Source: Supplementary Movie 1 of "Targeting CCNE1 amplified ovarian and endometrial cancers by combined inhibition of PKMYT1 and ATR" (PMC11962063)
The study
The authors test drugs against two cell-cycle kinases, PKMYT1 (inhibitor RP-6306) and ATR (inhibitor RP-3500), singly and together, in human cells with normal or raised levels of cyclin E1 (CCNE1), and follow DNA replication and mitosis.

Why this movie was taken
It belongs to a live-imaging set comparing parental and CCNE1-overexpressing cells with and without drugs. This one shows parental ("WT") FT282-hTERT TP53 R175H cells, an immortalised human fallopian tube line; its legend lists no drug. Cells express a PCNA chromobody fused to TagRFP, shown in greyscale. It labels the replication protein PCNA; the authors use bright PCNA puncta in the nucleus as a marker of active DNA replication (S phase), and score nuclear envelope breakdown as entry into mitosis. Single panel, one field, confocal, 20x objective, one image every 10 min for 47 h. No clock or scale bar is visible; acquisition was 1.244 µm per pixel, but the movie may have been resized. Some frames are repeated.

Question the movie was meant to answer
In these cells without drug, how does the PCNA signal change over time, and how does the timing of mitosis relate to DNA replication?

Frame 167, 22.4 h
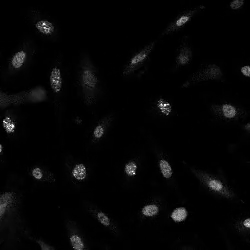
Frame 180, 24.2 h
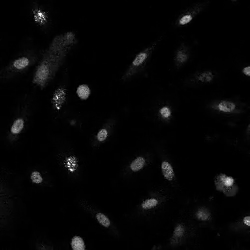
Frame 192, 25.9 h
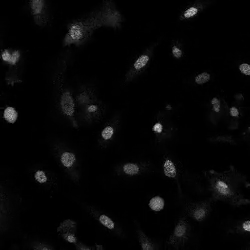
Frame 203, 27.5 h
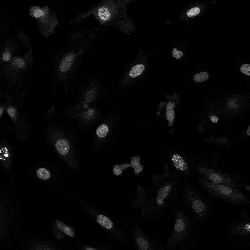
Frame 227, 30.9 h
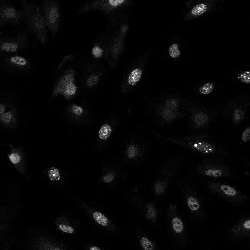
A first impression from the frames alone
One or two PCNA spots persist or reappear in an otherwise smooth G2 nucleus before the longest G2 measured. Seen: the coarse S-phase foci are gone at 25.5-25.9 h. One or two small bright spots then stand out at about 26.8-28.2 h, and the cell is a mitotic sphere at 29.3-29.5 h, about 4 h after its bulk foci vanished. Established: PCNA can be loaded outside bulk S phase at repair sites or late-finishing loci. Inference: a last unreplicated or damaged locus may be worked on in G2 and may be what delays mitosis. If so, 'smooth' hides a small amount of late DNA synthesis, and the G2 spread partly reflects unfinished business. This is also the closest the movie comes to an exception to foci loss before mitosis.

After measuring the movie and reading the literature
One bright PCNA spot late in G2
In 1 of 24 untreated cell divisions followed, a small spot of the replication protein PCNA lit up about two hours after DNA copying seemed finished and lasted about an hour before division; what it is, and whether it delayed division, was not tested.

PCNA gathers into bright foci where DNA is being copied; when they go, S phase is taken to be over. The first reader saw one or two small spots in a nucleus that looked finished, before an unusually long wait for mitosis.

First, what is untested. No marker of DNA synthesis or damage, no z-stack and no second untreated movie exist here, so what the spot is, and whether it delays mitosis, cannot be decided. The one test of the link that could be run came out against it: cells 28, 52 and 65 waited 3.5-3.7 h with no late spot, and late-spot frames do not track G2 length over 24 cells, though with one positive cell that test is weak.

What is seen. I followed the cell from S phase to division with repeated frames removed. Its coarse foci vanish at frames 187-189. Ten images then stay below threshold. From frame 201 one spot is detected in 7 of 8 images to 209, about 70 min, moving with the nucleus. It is lost at 210-212 as the nucleus compacts; the mitotic sphere at 216 shows none. So it is one spot, last seen about 1 h before envelope breakdown.

Against it: one to three pixels, integrated light overlapping noise, onset as the nucleus starts to shrink, and dim sub-threshold bright pixels on the same side earlier, so it may be an old focus becoming visible rather than a new one.

How rare. It is 1 of 24 intervals (median 2.3 h, range 1.5-4.0 h); the other 23 gave three isolated hits. Planted copies were detected in 224 of 333 trials and never without planting. The interval, 3.8-4.0 h, is nominally longest but within measuring error of two others. The five drug-treated movies gave no clear repeat; their hits look like S phase or its tail.

The likeliest reading is brief PCNA loading at one late site, by repair or last replication (about 50%). A late focus coming into view, an aggregate, and compaction texture remain.

The source's Fig. 5C plots only envelope breakdown during S phase, none in untreated WT, which this cell fits. I found no mention of late spots in the passages and supplements searched. The nearest opened paper shows G2 DNA synthesis under mild replication stress; another ends S phase at the last focus, a rule that would cut this cell's G2 from 4 h to about 1 h. What remains new is one case, of modest interest.

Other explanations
1) A leftover late-S focus, dim or out of plane, coming into view as the nucleus moved and contracted: about 25%. For: a single z position; last foci linger in some cells (52, 62); the brightest sub-threshold pixel at 190-199 is on the same side. Against: a 20x NA 0.45 section is thick (established optics), and the last S cluster lay lower left (about -2,+6). It would still be late PCNA, persistent rather than new.
2) Chromobody or perinuclear aggregate or vesicle: about 15%. For: very small and sharp. Against: not seen in the sphere at 216-217, though the bright compact stage and focus could hide it.
3) Noise or texture raised by compaction: about 10%. For: integrated light overlaps noise; nuclear mean rises from 60 to 90. Against: 7 of 8 images at one place; z about 10 at 203-204 before most of the compaction; the other long-G2 cells have no such run.
4) Hot pixel, repeated frame or splice: excluded.
5) 'This locus delayed mitosis': untested, and the counts give no support; under 10%.

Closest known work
Nearest, PMC9226383 (opened at keyword passages; Cell Rep 2022): under mild replication stress (aphidicolin), U2OS cells keep synthesising DNA through G2 and into mitosis, and this relieves an ATR block. Same: late DNA synthesis tied to mitotic timing. Differs: drug-induced and EdU-based; DMSO controls barely showed G2/M EdU foci; no live PCNA spot in the passages read.
PMC3447815 (opened at passages; PLoS One 2012): PCNA chromobody in HeLa; S/G2 scored as resolution of the last remaining focus, G2 129 +/- 15 min. Same: reporter type and G2 length. Differs: no returning focus in the passages read. By its rule this cell's G2 would be about 1 h instead of 4 h.
PMC6039720 (opened at passages; Mol Cell 2018): PCNA chromobody plus PLK1 sensor; PLK1 activity appears when the bulk of foci go. Differs: bulk foci only.
Abstracts only: PMC6322364, PMC7900609.
Left as new: only a single undrugged cell in which a spot crosses threshold after about 1.7 h of smooth signal; a case, not a mechanism.

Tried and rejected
Hot pixel or duplicate frames; wrong-cell tracking (followed by program to frame 212, a check, and by eye to the sphere at 216); a clearly persisting focus (below threshold for 10 images, a check, though a dim precursor is not excluded); spot count explaining G2 length; repetition in movies 2-6. The automatic mitotic-sphere detector missed most spheres, so NEBD frames were read by eye from strips, error one or two images. The end of foci depends on the mask by one or two images (frame 187 just passes in a check, not). The first all-movie run stopped without output and was redone. Edge-touching tracks were left out of the 24; four tracks with lost or uncertain NEBD were scored separately.

